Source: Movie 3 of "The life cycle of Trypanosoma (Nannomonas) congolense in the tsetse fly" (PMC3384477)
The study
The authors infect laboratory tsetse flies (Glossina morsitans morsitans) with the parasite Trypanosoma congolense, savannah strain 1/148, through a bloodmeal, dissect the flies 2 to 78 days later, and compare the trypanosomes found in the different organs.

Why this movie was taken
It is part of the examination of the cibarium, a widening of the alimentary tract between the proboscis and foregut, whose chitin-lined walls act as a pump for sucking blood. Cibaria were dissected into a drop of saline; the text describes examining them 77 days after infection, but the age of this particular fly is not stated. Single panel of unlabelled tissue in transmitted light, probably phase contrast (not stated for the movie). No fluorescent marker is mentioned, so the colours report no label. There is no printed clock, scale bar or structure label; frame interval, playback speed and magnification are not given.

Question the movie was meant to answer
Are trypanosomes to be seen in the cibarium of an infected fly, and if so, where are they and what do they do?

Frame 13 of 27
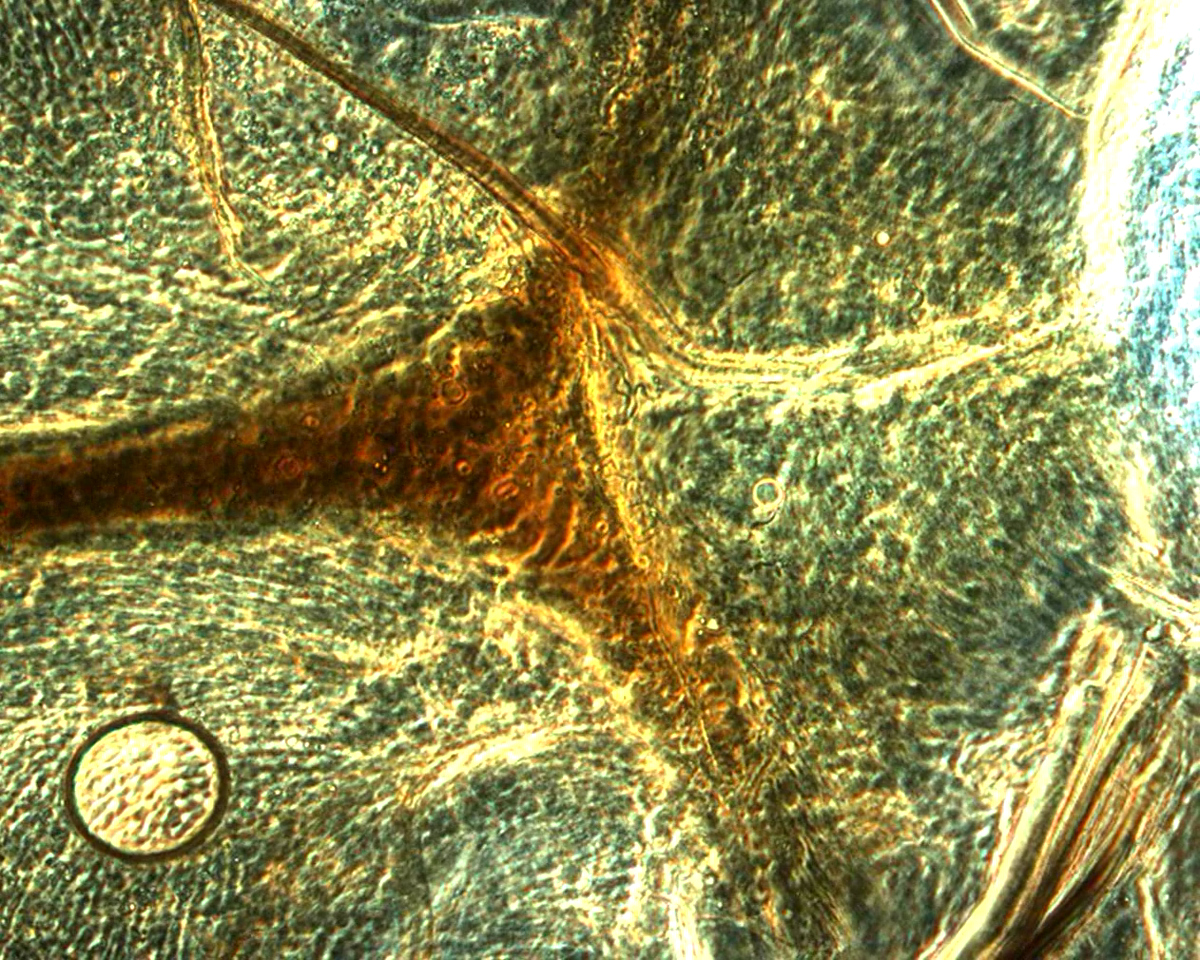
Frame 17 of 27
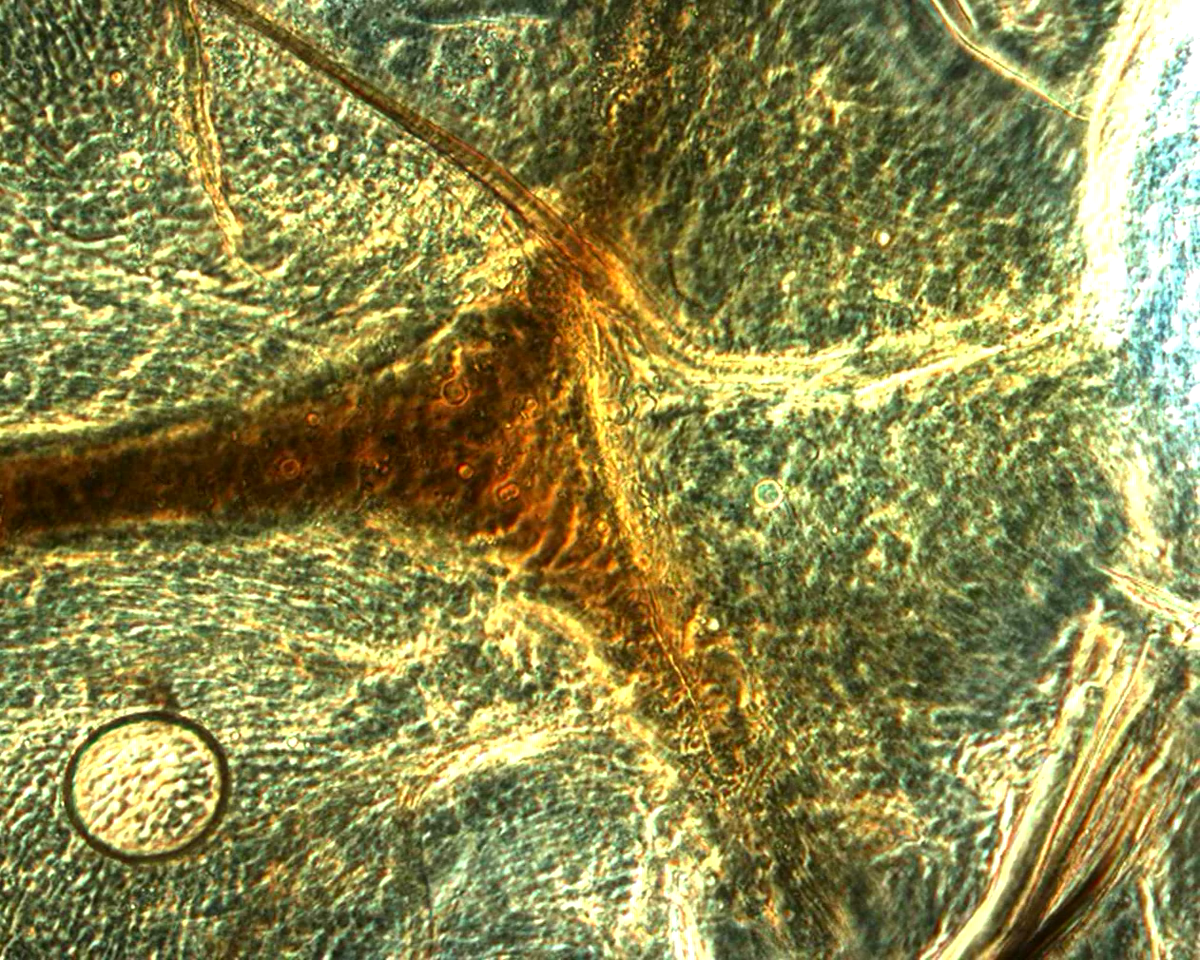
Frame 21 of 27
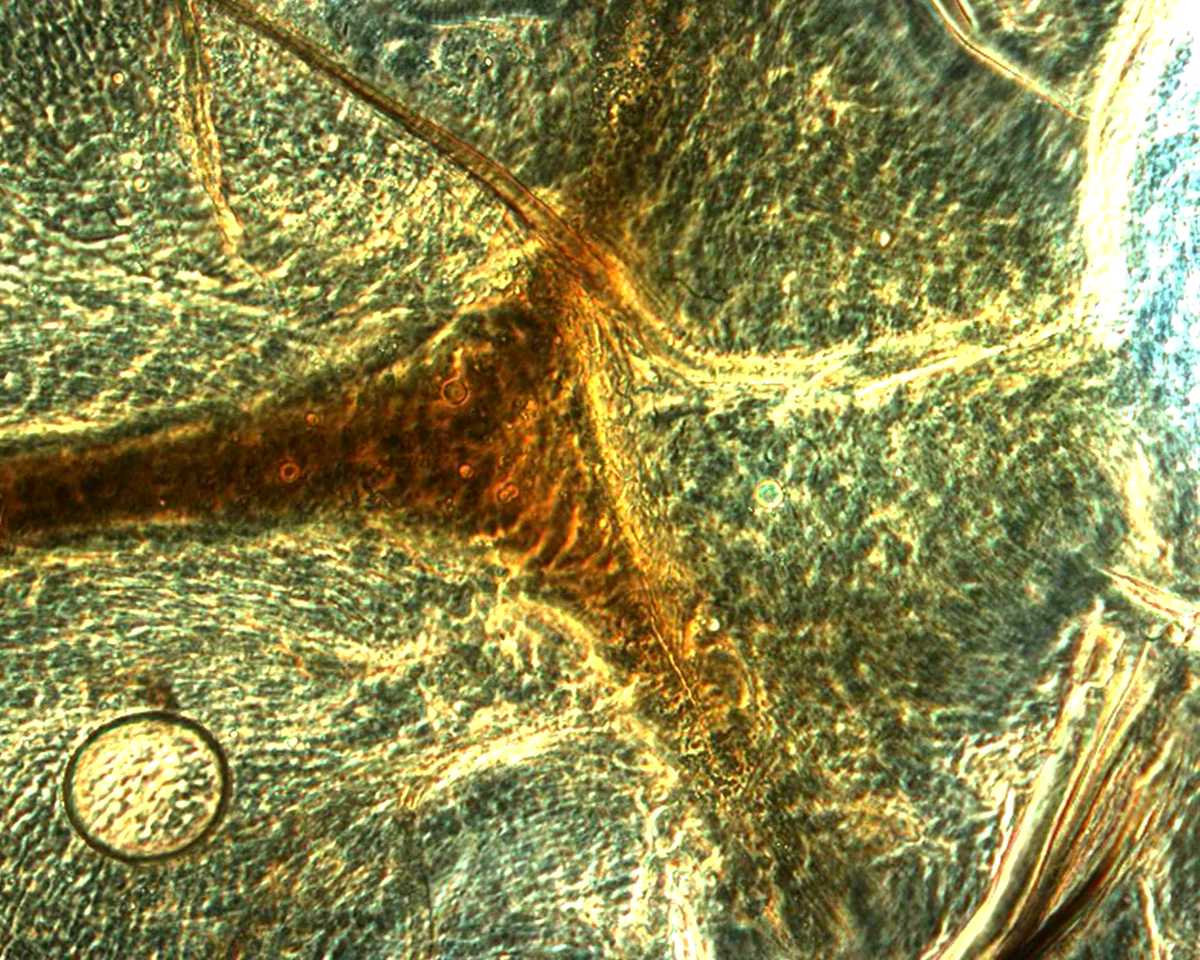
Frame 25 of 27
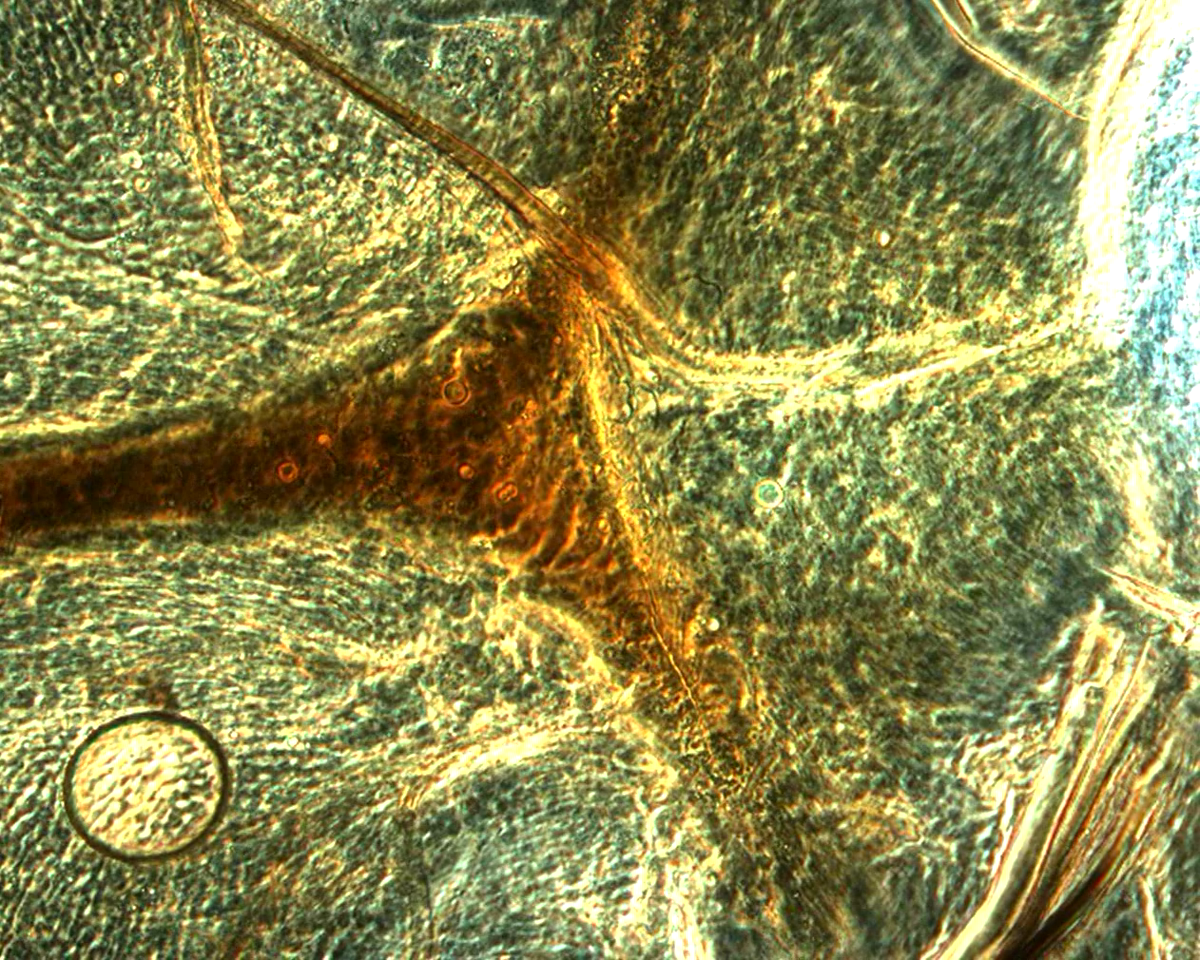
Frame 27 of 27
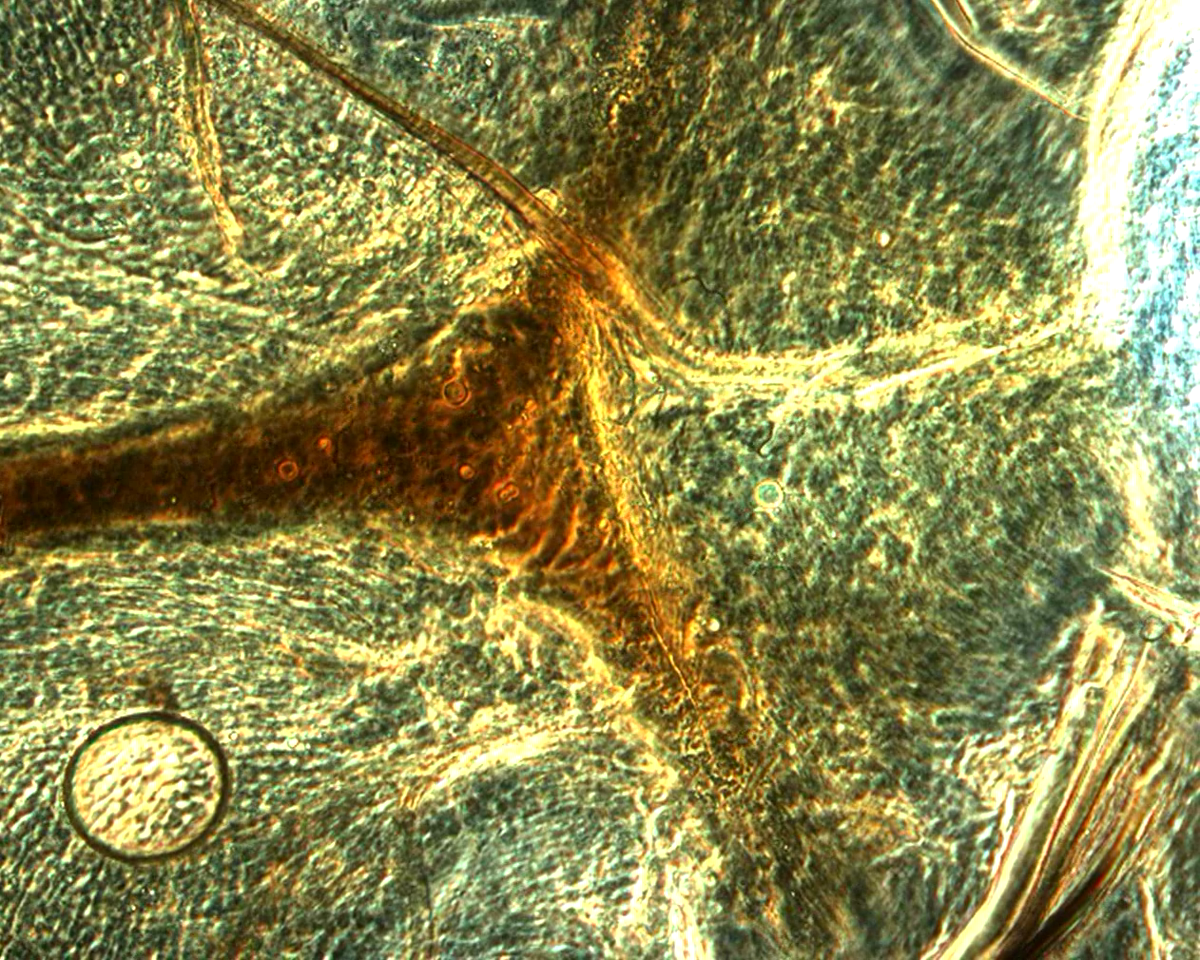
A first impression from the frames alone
A droplet-like body and a bent thread move together: cargo pulled by a trypanosome, or one rounded-up cell. In the frames, the small bright body stays nearly still over the stem through about frame 21. A dark bent thread is then resolved beside it in frame 22. By frames 24-25 the body has moved about two of its own diameters across the stem toward the thread, and it then slows. The neighbouring ring to its left and the paired rings to its right hold their places, so bulk flow or stage drift fits poorly. Inference: either a beating cell adheres to a droplet and pulls it, or the body is the swollen end of the same trypanosome, as in a stressed or dying cell. The thread may have been present but out of focus before frame 22. The second reading matters because droplets lying near threads would then be altered parasites.

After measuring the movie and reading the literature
A small droplet shifts when a thread appears
In the mouth pump of an infected tsetse fly, one small round body that had sat still moves two to three of its own widths as a thread, probably a trypanosome, appears beside it; by the last two of the six frames the thread lies at its side, which suggests a droplet being shoved, not the end of a cell.

The cibarium is the fly's sucking pump, and this movie was posted to show trypanosomes in it. What follows rests on one event: one body, one thread, six frames. Contact, depth, timing and the nature of the body could not be tested in this file.

A small refractile body sits over the pigmented stem and stays put until frame 21, apart from slow drift. In frame 22 a bent thread appears nearby, and the body then moves 12, 10, 5.5, 2 and 2.5 px per frame, about two to three of its own widths in all. Four of four other clearly resolved droplets hold within about 2 px. Among 61 automatically listed spots, seven others also shifted, with weak matches or beside moving threads. The thread is at background in frames 16-21 and strong in 22-27. The observation is confirmed.

The reader offered two readings: a cell pulling a droplet, or one cell with a rounded end. The distance from the thread's lower tip to the body falls from 62 to 25 px, so it is not rigid, although a bending cell could shorten it too. More telling, the thread lies to the side of the body in two of six frames (26, 27) and runs unbroken past it in one (26). Against stricter, textured controls, the segment above the body is clear in only two of six frames (25, 26), and it overlies an older bright streak. In frames 22-25 the thread leads to the body, much as a tail would. At frame 22 its detected end is still 38 px away, so contact at the start is not shown. The paper's Figure 8A also shows a fixed proboscis epimastigote with a bulbous posterior tip, which makes the rounded-end reading biologically plausible. I leave it at about 15%.

The likeliest account, about 70%, is that a lashing trypanosome knocked or dragged a passive droplet a short way and came to lie beside it. Mechanical cause and inertness are inferred. Brief sticking cannot be separated from pushing.

The source paper's text, Figures 2, 3 and 5-9 and supplement S2 do not report the event, and neither other movie is a useful control. Trypanosomes displacing beads and red cells are already described in PMC3499580, and a comparable entrainment by an alga in PMC4992151. What is left as new is only the setting, in one example. Staining the body's membrane, and depth sections at the true frame rate, would settle whether it is a droplet or a piece of parasite.

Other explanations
1) Towed cargo, firmly stuck: about 15%, a sub-type of the best explanation. FOR: closest detected approach stays about 9-16 px in frames 23-27. AGAINST: tip distance shrinks in every frame, so it is not fixed at one distance from the tip, though a bending cell could shorten that distance. Six frames cannot separate brief contact from adhesion.
2) Swollen end of the same cell: about 15%, raised from 8%. FOR: the thread leads to the body in frames 22-25 (a check picture); a straight tip distance can shrink if a cell bends; Figure 8A shows a T. congolense epimastigote with a bulb at its posterior tip, fixed. AGAINST: body alone with no detectable thread in 16-21 (the thread could have been out of focus); thread clearly beside it in frames 26-27; unbroken past it in frame 26. It needs a second cell or an out-of-plane bend.
3) Body is a coiled cell: about 5%. FOR: 1 ring elsewhere (x 1150, y 630) is a thread that opens and closes. AGAINST: this body keeps a round bright form and does not shrink.
4) Chance coincidence, or the body itself moving in depth: about 7%. FOR: its look changes from ring to bright spot, so it also changed focus. AGAINST: abrupt start with the thread.
5) Stage drift or bulk flow: under 3%.

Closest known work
Nearest: PMC3499580 (opened). Its Video S1 legend says tumbling and swimming trypanosomes displace beads (roughly 2 um in 30 ms, at least 5 pN), and the text says red cells are readily displaced. Same: a trypanosome moves a passive particle. Left as new: only the place (tsetse cibarium, T. congolense infection) and the unidentified natural body, n = 1.
PMC4992151 (opened): Chlamydomonas displaces colloids in close-contact jumps, then the particle slides along the cell and is left behind; different organism and flagella.
PMC6759355 (opened): T. carassii anchors to blood cells by its posterior end; nearest to the adhesion rival.
PMC5039179, PMC10337175, PMC5570225, all opened: trypanosomes in tsetse; no particle displacement in the passages read.
PMC10004597 and PMC4180810: abstract openings only, not opened.

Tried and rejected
Drift, flow and focus as the cause of the motion. First ridge test: self-referenced, and nulls contaminated by moving cells; its high nulls are reported. Static null lay in a smooth dark part of the stem and was too lenient for the long path, so it was repeated with 36 textured paths: support for the upper segment fell from 4 frames to 2. First tip tracers jumped between structures; replaced by a seeded tracer. The automatic spot list gives 7 other apparent movers that I could not resolve. Movie 1 debris tracking was cut off in the output and is not used. Withdrawn from my first report: that no source figure shows a cell with a rounded end (wrong, Figure 8A) and that contact at frame 22 was shown (it was not).

